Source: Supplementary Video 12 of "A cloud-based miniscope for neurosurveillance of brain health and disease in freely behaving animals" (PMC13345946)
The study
The authors build a light, head-mounted, internet-controlled microscope (CloudScope) that images the mouse cortex for a day or longer while the animal behaves freely, and use it in healthy mice, a seizure model and a brain tumour model.

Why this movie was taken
It is part of the brain tumour work. GFP-labelled GL261 mouse glioma cells were injected into the brain of an adult female C57BL/6J mouse (M6) under a cranial window, then imaged in the early, tumour initiation phase. Cells were located by GFP fluorescence; 100 were tracked. Coloured circles and lines mark tracked cells and their paths; colours only tell cells apart. The grey background is a map of the cortical blood vessels, which appear dark. Panel a is the wide field, with boxes R1 to R3 enlarged in b, c and d. The printed clock runs from 1 to 72 h; the interval between movie frames is not stated. Scale bars: 600 µm (a), 50 µm (b), 80 µm (c, d).

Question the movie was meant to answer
What do individual glioma cells do over three days in the living brain, relative to one another and to blood vessels?

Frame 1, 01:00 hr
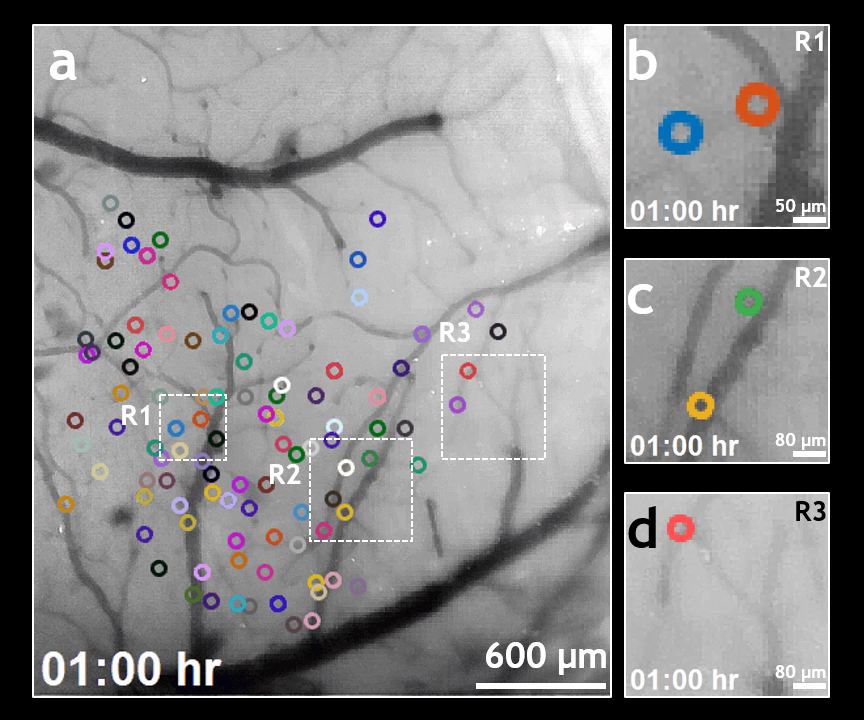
The system is a newly seeded glioma in living mouse cortex. GL261 cells are syngeneic with the C57BL/6J host, so they face intact vessels, resident glia and a working immune system. Surface vessels, dark probably because haemoglobin absorbs light, supply and drain the tissue. In other glioma studies, cells migrate through brain tissue by repeatedly extending a leading process and pulling the cell body after it, and many use the outer walls of vessels as tracks, gaining a guide as well as access to oxygen and nutrients. The movie tests whether individual cells do this over three days, or instead wander, stay put, or meet one another.

At 1 h the tracked cells are dispersed over roughly 2 mm of cortex, mostly between two large surface vessels and denser on one side, which probably reflects where the injection delivered them. No paths have been drawn yet, so motility is unknown. Some cells already overlie or adjoin vessels, while many lie in the tissue between. In R1, one cell sits beside a vessel and another about 120 µm from it; in R2, one cell overlies a vessel near a junction. This flat view cannot prove contact, since depth is unresolved, and the markers hide cell shape.

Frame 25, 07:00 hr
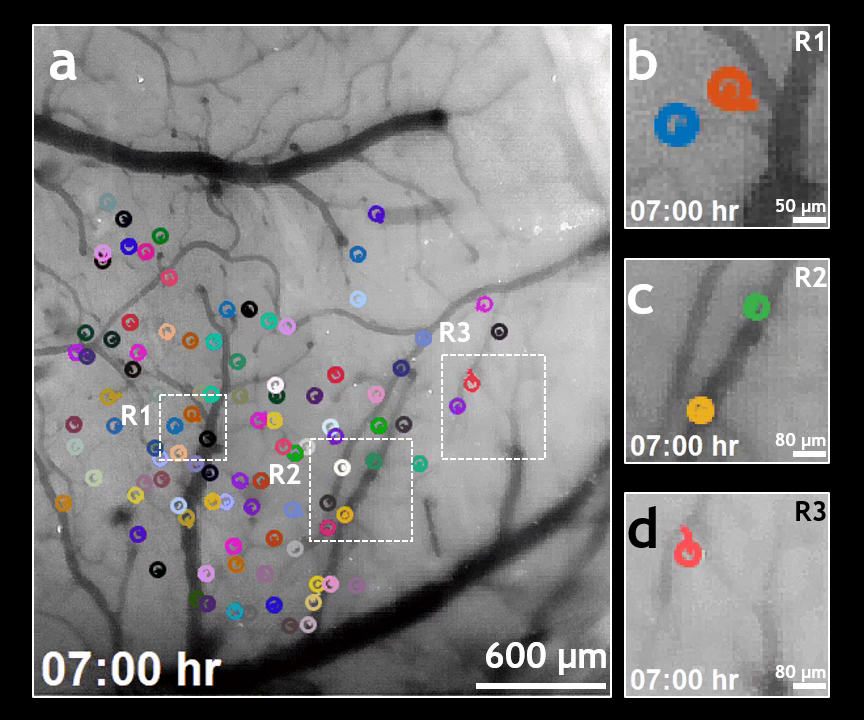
The glioma population is mostly settling in place, while a minority of cells make short, uneven moves. The R3 cell covers about 60–65 µm, mostly between 2 and 4 h, then nearly pauses while its neighbour outside the inset stays put. In other glioma studies, cell bodies advance in bursts as adhesion and actomyosin pull them forward behind a leading process; that probably underlies this burst and pause, though cell shape is unseen.

In R1, the cell that began beside the vessel moves away from it toward its neighbour. Their separation falls from about 125 to 100 µm, mostly early, so vessel proximity alone does not hold a cell. Chemical attraction is possible, but one approach could be chance. The R2 pair stays near its vessel with little net movement. Several cells outside the featured boxes also shift by roughly 50–65 µm: two on the left flank outward, one above R3 toward a large vessel, and one near the lower large vessel in that vessel's direction. Most other displacements are too close to the shared image shift to count as migration.

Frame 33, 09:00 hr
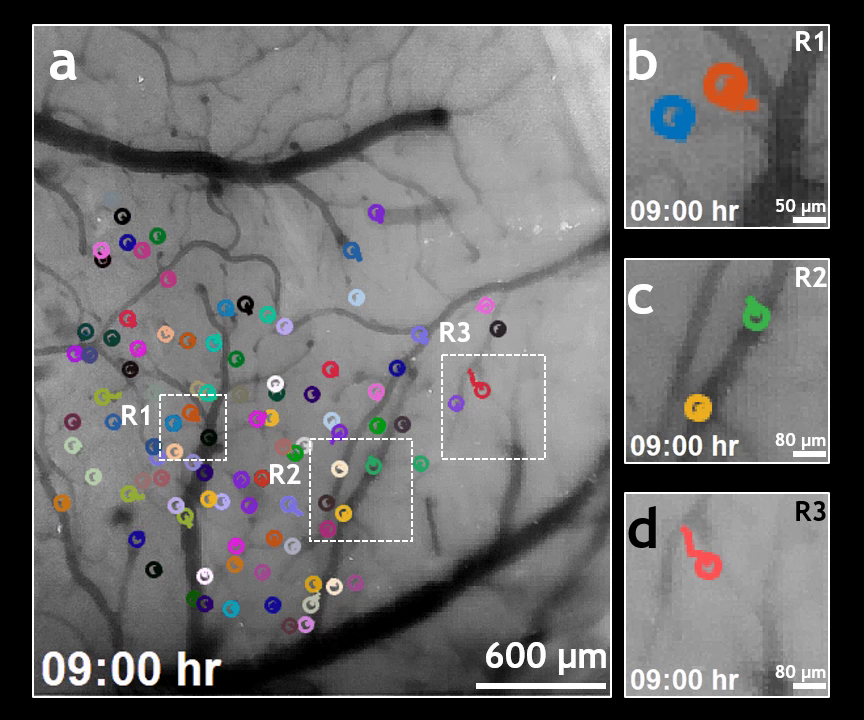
The R3 glioma cell resumes migration in two steps, while most of the population still holds position. It first moves sideways between 7 and 8 h, then turns obliquely deeper into the inset between 8 and 9 h, leaving a bent path. Net displacement is about 55–60 µm. Its neighbour barely moves, so tissue shift cannot explain this. The cell leaves the side of a faint vessel for tissue between vessels, which argues against simple vessel tracking here; it is probably re-polarising its protrusions between bursts, though cell shape is hidden.

In R2, the cell farther from the junction begins a small move of about 20 µm, mainly after 8 h. It runs obliquely from beside the vessel toward it rather than along it, too little to establish guidance. The R1 pair's approach stalls at roughly 95 µm. A left-flank cell keeps moving outward by about 25–30 µm, and a few others make similarly short moves in different directions, giving no sign of coordinated migration.

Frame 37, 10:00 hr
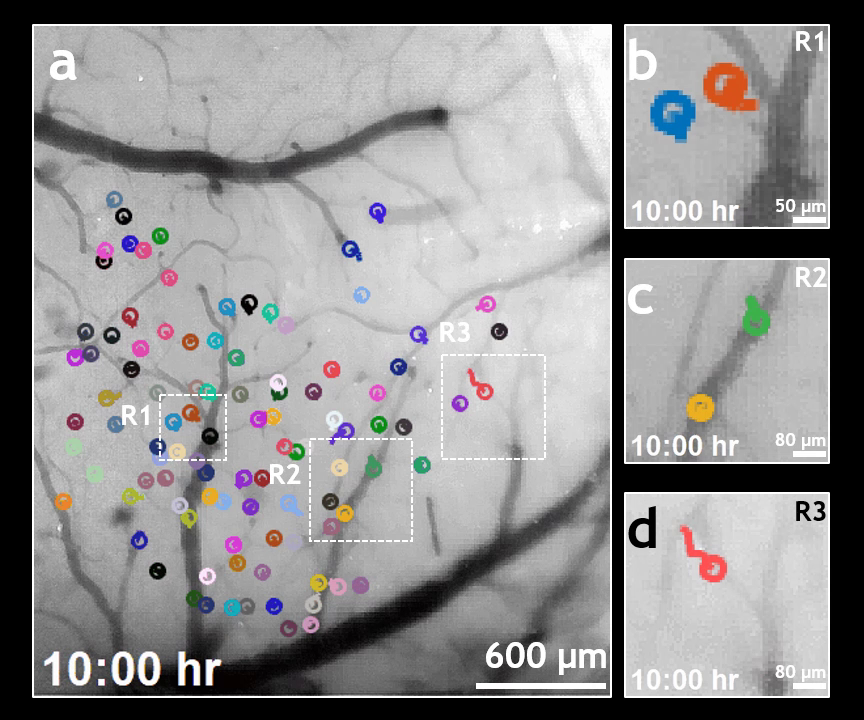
Most of the glioma population stays put this hour, and the two cells that had been moving fastest slow down. The R3 cell shifts only about 15 µm, and its previously still neighbour shifts about as far the same way, as do many other cells, so this probably reflects shared tissue or image shift. The left-flank cell also stops its outward run. Both cells fit burst-and-pause migration, perhaps with adhesions holding the cell body while a new protrusion forms, although the markers hide any protrusion.

In R2, the upper cell keeps creeping, by 10–15 µm, and the pair's separation falls from about 265 to 250 µm, close to the measurement limit. Its path still crosses obliquely from beside the vessel onto it, so it may show approach to the vessel but not tracking along it. The R1 pair remains stalled at 90–95 µm, giving no sign of sustained attraction.

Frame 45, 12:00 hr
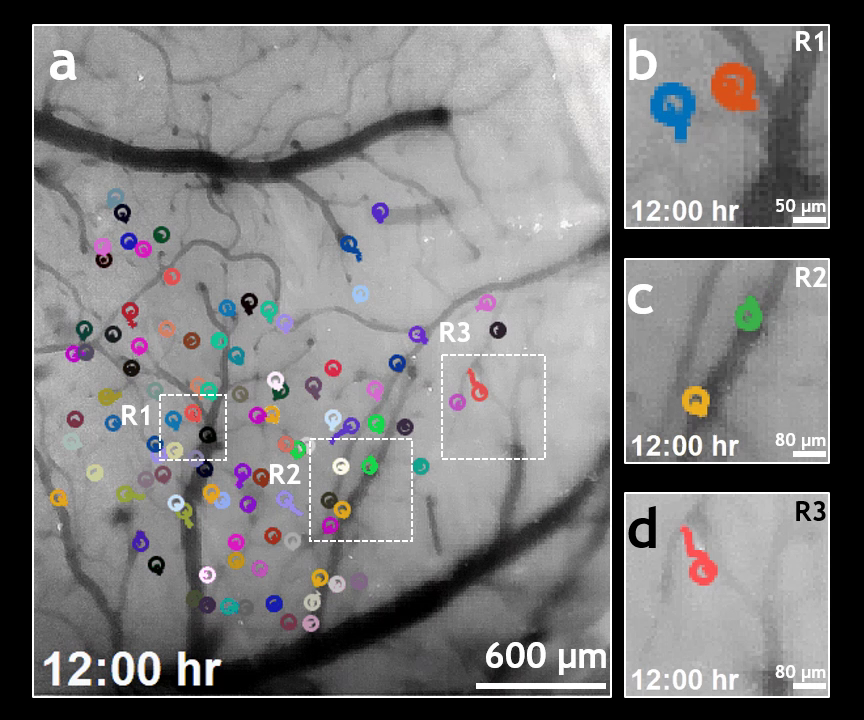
The glioma population remains largely settled: the R3 cell gives back ground, while a cell just above R2 keeps advancing. The cell above R2 gains about 30 µm through tissue to the side of the R2 vessel, one of the largest moves of this interval, so migration continues outside the featured pairs. In R3, the cell drifts about 25–30 µm sideways, towards the side it had left, while its neighbour shifts about half as far. Part of this is therefore probably a real reversal, so the cell's earlier burst did not commit it to a lasting direction. In other glioma studies, cells change direction by retracting one protrusion and extending another, which may be happening here unseen.

In R1, the cell that had left the vessel steps back towards it by about 12 µm before 11 h, then holds. The pair loosens briefly, then lies about 95 µm apart, further weakening the case for attraction.

Both R2 cells shift roughly 20–25 µm the same way and stay about 240 µm apart, so shared tissue or image movement explains most of this. The upper cell now lies nearer the vessel's edge, weakening my earlier suggestion that it was approaching the vessel. The vessels look more distinct as the whole field darkens, so this is not evidence of dilation.

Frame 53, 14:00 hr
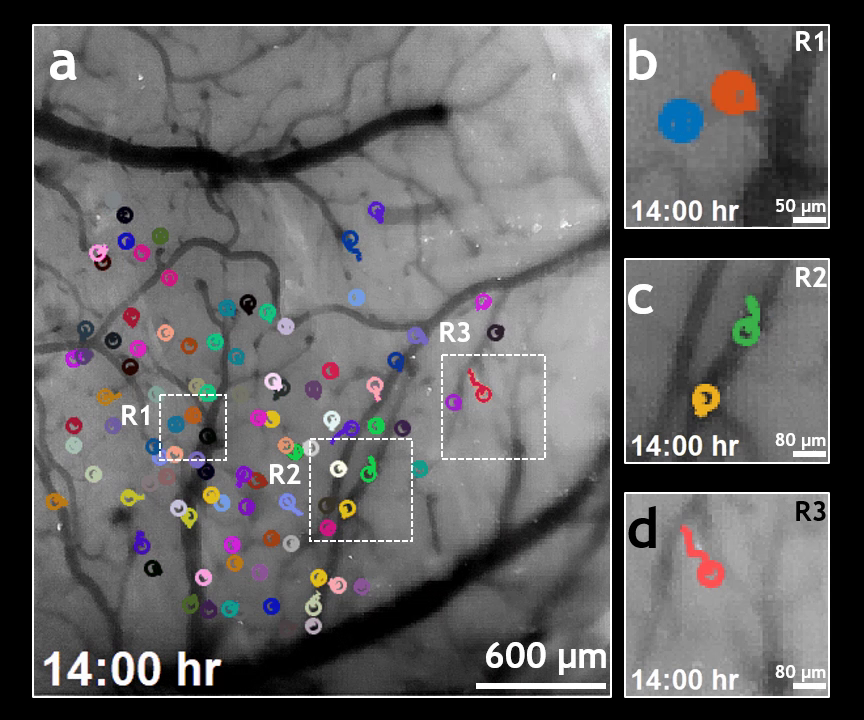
Two glioma cells in R2 now move towards each other while most of the population holds position. Their separation falls from about 245 to 190 µm, mainly after 13 h. The upper cell advances roughly 40 µm down the vessel, and its partner then steps about 25 µm against the slight drift of most other cells. Tissue shift therefore cannot explain the approach, which revives the possibility of vessel guidance that I had weakened at 12 h. Both cells overlie the vessel, so they may be sharing its outer wall as a track. Mutual attraction or coincidence could look the same, and depth is unresolved.

The R3 cell reverses its earlier retreat and moves roughly 20 µm away from its neighbour before 13 h, then nearly stops, consistent with repeated re-polarisation rather than a fixed heading. In R1, both cells first shift together; the one farther from the vessel then moves slightly on its own, leaving the pair near 90 µm apart. Proximity to another glioma cell alone still does not produce steady approach.

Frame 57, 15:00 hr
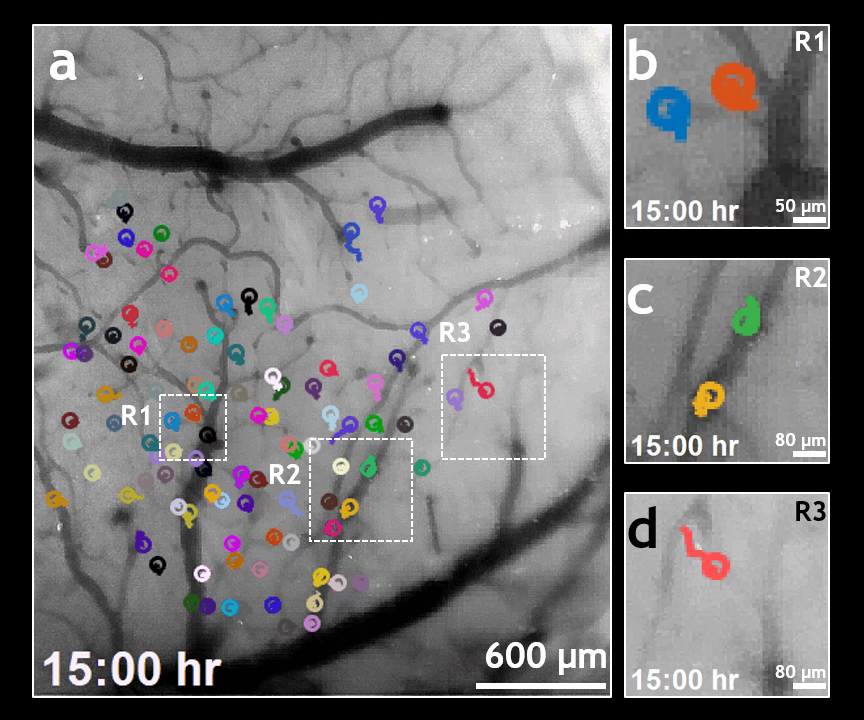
Most of the glioma population gains no ground this hour, and neither close pair continues to draw together. Nearly all tracked cells shift about 15 µm in the same direction while the surface vessels stay almost in place. That coordination is unlikely to be migration and probably reflects alignment between the cell positions and the vessel map, or slight tissue movement.

In R2, the upper cell backs up the vessel by about 25–30 µm, more than the shared shift, while its partner barely moves. Their separation grows from about 190 to 205 µm, so the earlier convergence was not sustained. A vessel wall could support movement either way, but a step this small does not show tracking.

In R1, the cell farther from the vessel moves away from its partner, widening the gap from about 90 to 105 µm. This further weakens the case for attraction. The R3 cell moves with its neighbour, so it is probably pausing between bursts.

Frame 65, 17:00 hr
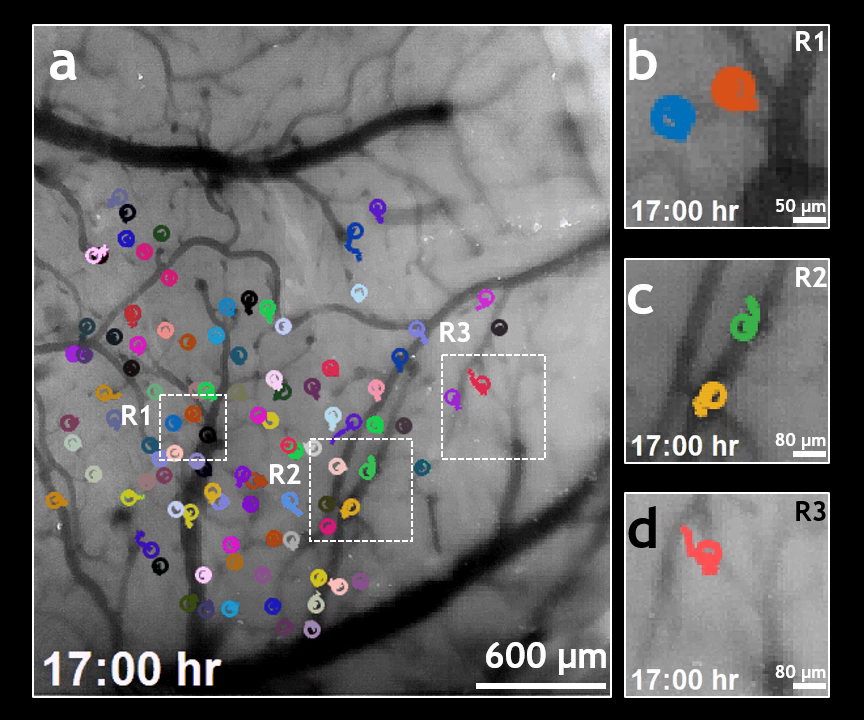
A few glioma cells are probing back and forth rather than travelling, while most hold position. In R3, the cell backs up about 30–35 µm toward its earlier path, mainly before 16 h, while its neighbour moves much less. This second clear reversal supports repeated re-polarisation, probably with weak or changing directional cues. With the reversal before 12 h and this one, the cell now lies about a third closer to its start than at 14 h.

In R2, separation falls from about 200 to 170 µm by 16 h as both cells step toward each other, then loosens slightly to about 180 µm. The cells end slightly closer than at 14 h. Both still overlie the vessel, which fits back-and-forth movement on its wall, but neither tracking nor mutual attraction is shown.

Toward the lower left edge of the seeded area, one cell moves about 40 µm, mostly after 16 h, while its nearest neighbour barely shifts, so bursts remain individual. The R1 pair stays about 105 µm apart. The vessels again darken with the field, which is not evidence of dilation.

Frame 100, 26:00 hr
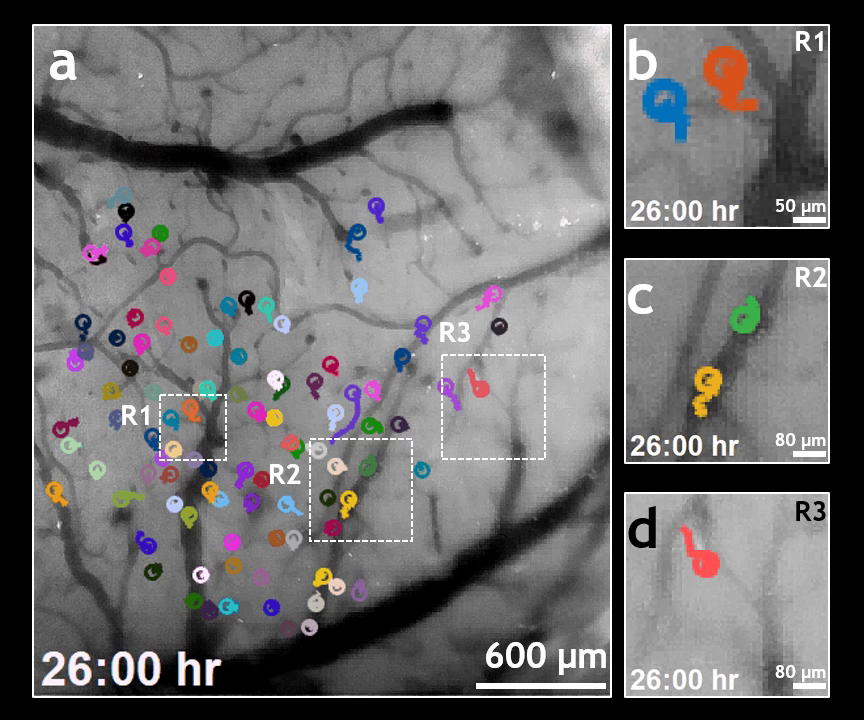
The largest movements now come from glioma cells outside the featured pairs. Just above R2, one cell travels about 130 µm, mostly by 21 h, then nearly stops. Its curved path runs through tissue to the side of the R2 vessel, so fast travel does not require a visible surface vessel. Unresolved capillaries could still guide it; in other glioblastoma models, cells at the invading edge associate with capillaries more than with larger vessels (PMC7012982). Beside the R3 cell, another moves about 60 µm, mainly by 20 h. Near the lower large vessel, one moves about 55 µm toward that vessel, and above R3, one creeps about 40 µm to the edge of a large vessel, suggesting but not proving perivascular contact. The R3 cell swings forward and back without settling and ends about 25 µm ahead.

In R2, the cells close to about 140 µm at 20 h as both step along the vessel, then loosen within an hour and hold near 170 µm, so the approach was brief and shows no lasting attraction. The R1 cells shift 30–35 µm in parallel and end about 105 µm apart; some nearby cells shift likewise, so tissue or alignment drift may contribute. A cell over the vessel trunk in R1 loses its marker between 21 and 22 h; death, depth change, weak GFP or tracking failure would look the same.

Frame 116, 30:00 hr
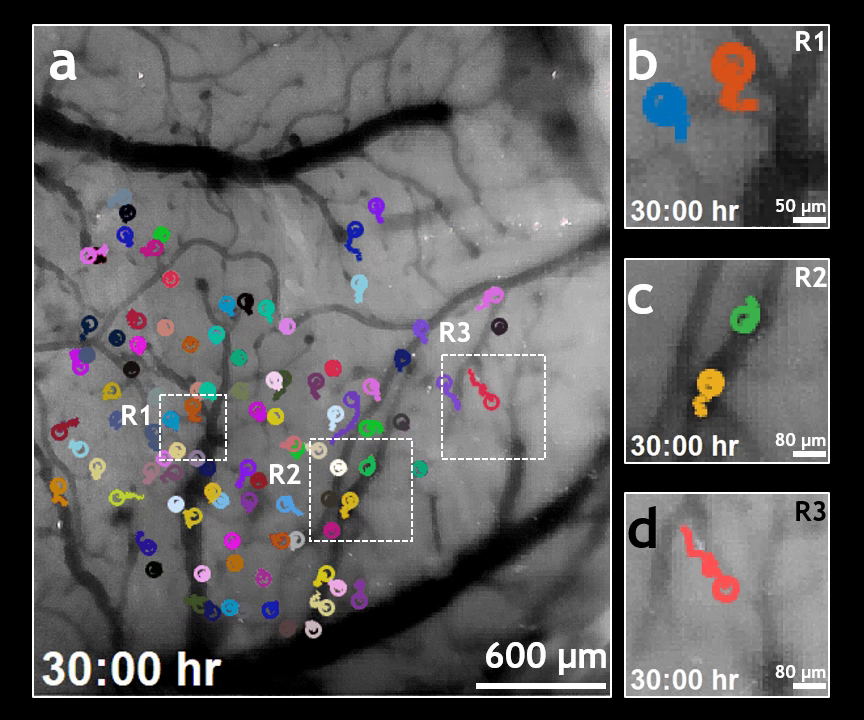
The R3 glioma cell resumes migration and makes one of its longest advances so far, while most of the population stays put. It travels about 75–80 µm: a burst of roughly 50 µm before 27 h, a near-pause until 29 h, then a step of about 30 µm. Its neighbour barely moves, so this is not tissue shift. The repeated burst and pause probably reflects cycles of protrusion, adhesion and rear contraction. The new steps extend its earlier oblique path, so I overstated its lack of direction: reversals interrupt its travel, but the net heading persists. It now lies closer to a vessel in R3 but has not visibly reached it, so vessel attraction remains a guess.

Below R2, another cell moves about 45–50 µm toward the lower large vessel, adding to the travel in that direction seen nearby.

The R2 cells hold about 175 µm apart on their vessel, showing that a perivascular position can coincide with little travel. The R1 pair loosens from about 105 to 120 µm, again without attraction. The fast traveller above R2 makes no further advance, so its earlier speed was also temporary.

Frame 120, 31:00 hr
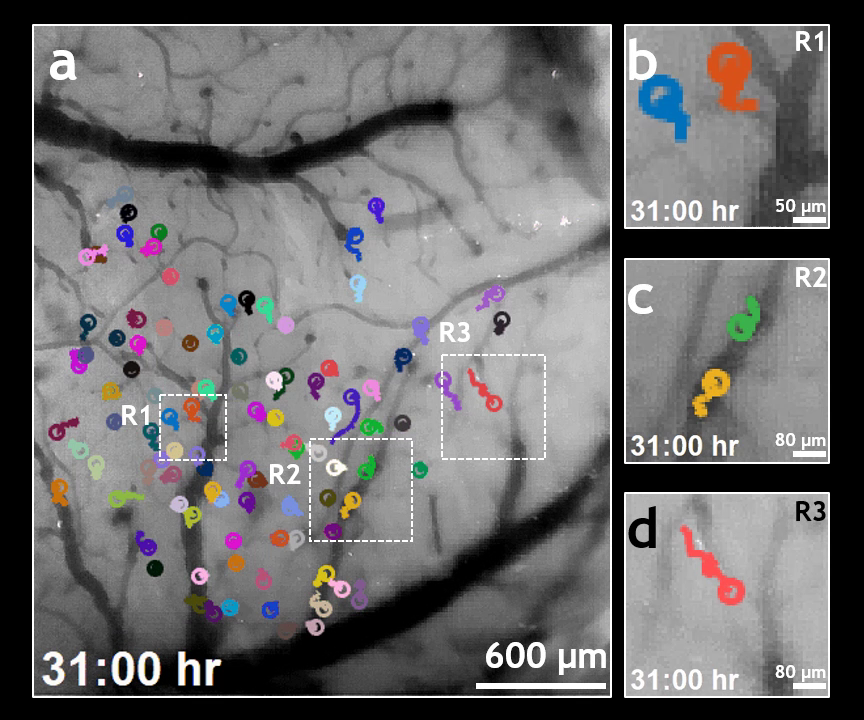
The two R2 glioma cells draw closer again, returning almost to their smallest spacing, seen briefly at 20 h, while most of the population stays within the jitter of about 15 µm. Separation falls from roughly 180 to 150 µm, mostly because the upper cell moves 20–25 µm down the vessel; its partner shifts only 10–15 µm, in a different direction, so shared tissue shift does not explain the approach. The upper cell lies along the vessel's edge, where perivascular matrix and astrocyte endfeet could give it grip and direction. This fits vessel guidance, but similar approaches reversed at 15, 17 and 21 h. Attraction between the cells also remains possible.

The R3 cell adds only about 13 µm along its heading, so it is probably pausing after its long advance. Beyond the upper edge of R3, another cell moves about 25 µm. The R1 pair stays near 120 µm apart, so closeness alone still does not draw cells together.

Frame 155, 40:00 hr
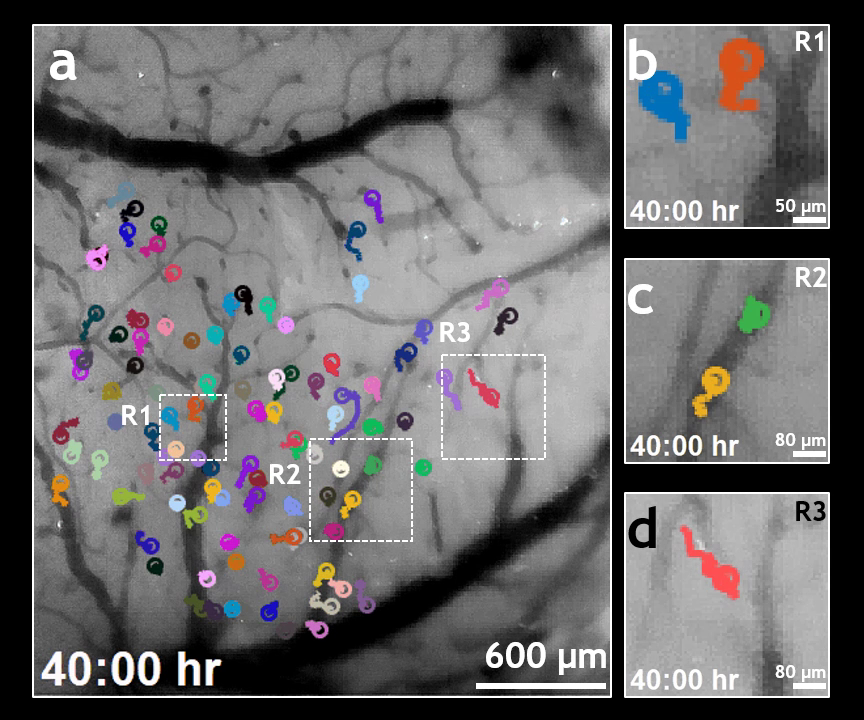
Several glioma cells give up ground they had gained, while most of the population makes only small net moves. In R3, the cell holds until 34 h, retreats roughly 25–45 µm along its path by 35 h, then stays near there. Its neighbour barely shifts, so this is probably another reversal of polarity rather than tissue movement.

In R2, the upper cell backs up the vessel, mainly before 35 h, while its partner holds still; their separation returns to about 180–185 µm. The approach at 31 h did not last, which weakens its support for guidance or attraction. The R1 spacing fluctuates and ends wider, near 135 µm.

The fast traveller above R2 moves again after its long pause, turning about 45 µm sideways against the small shared shift of other cells. Below R2, another cell moves about 60 µm, mostly by 34 h, to where a neighbour was marked; contact or merger cannot be judged. Glioma cells evidently can re-enter migration after many hours at rest.

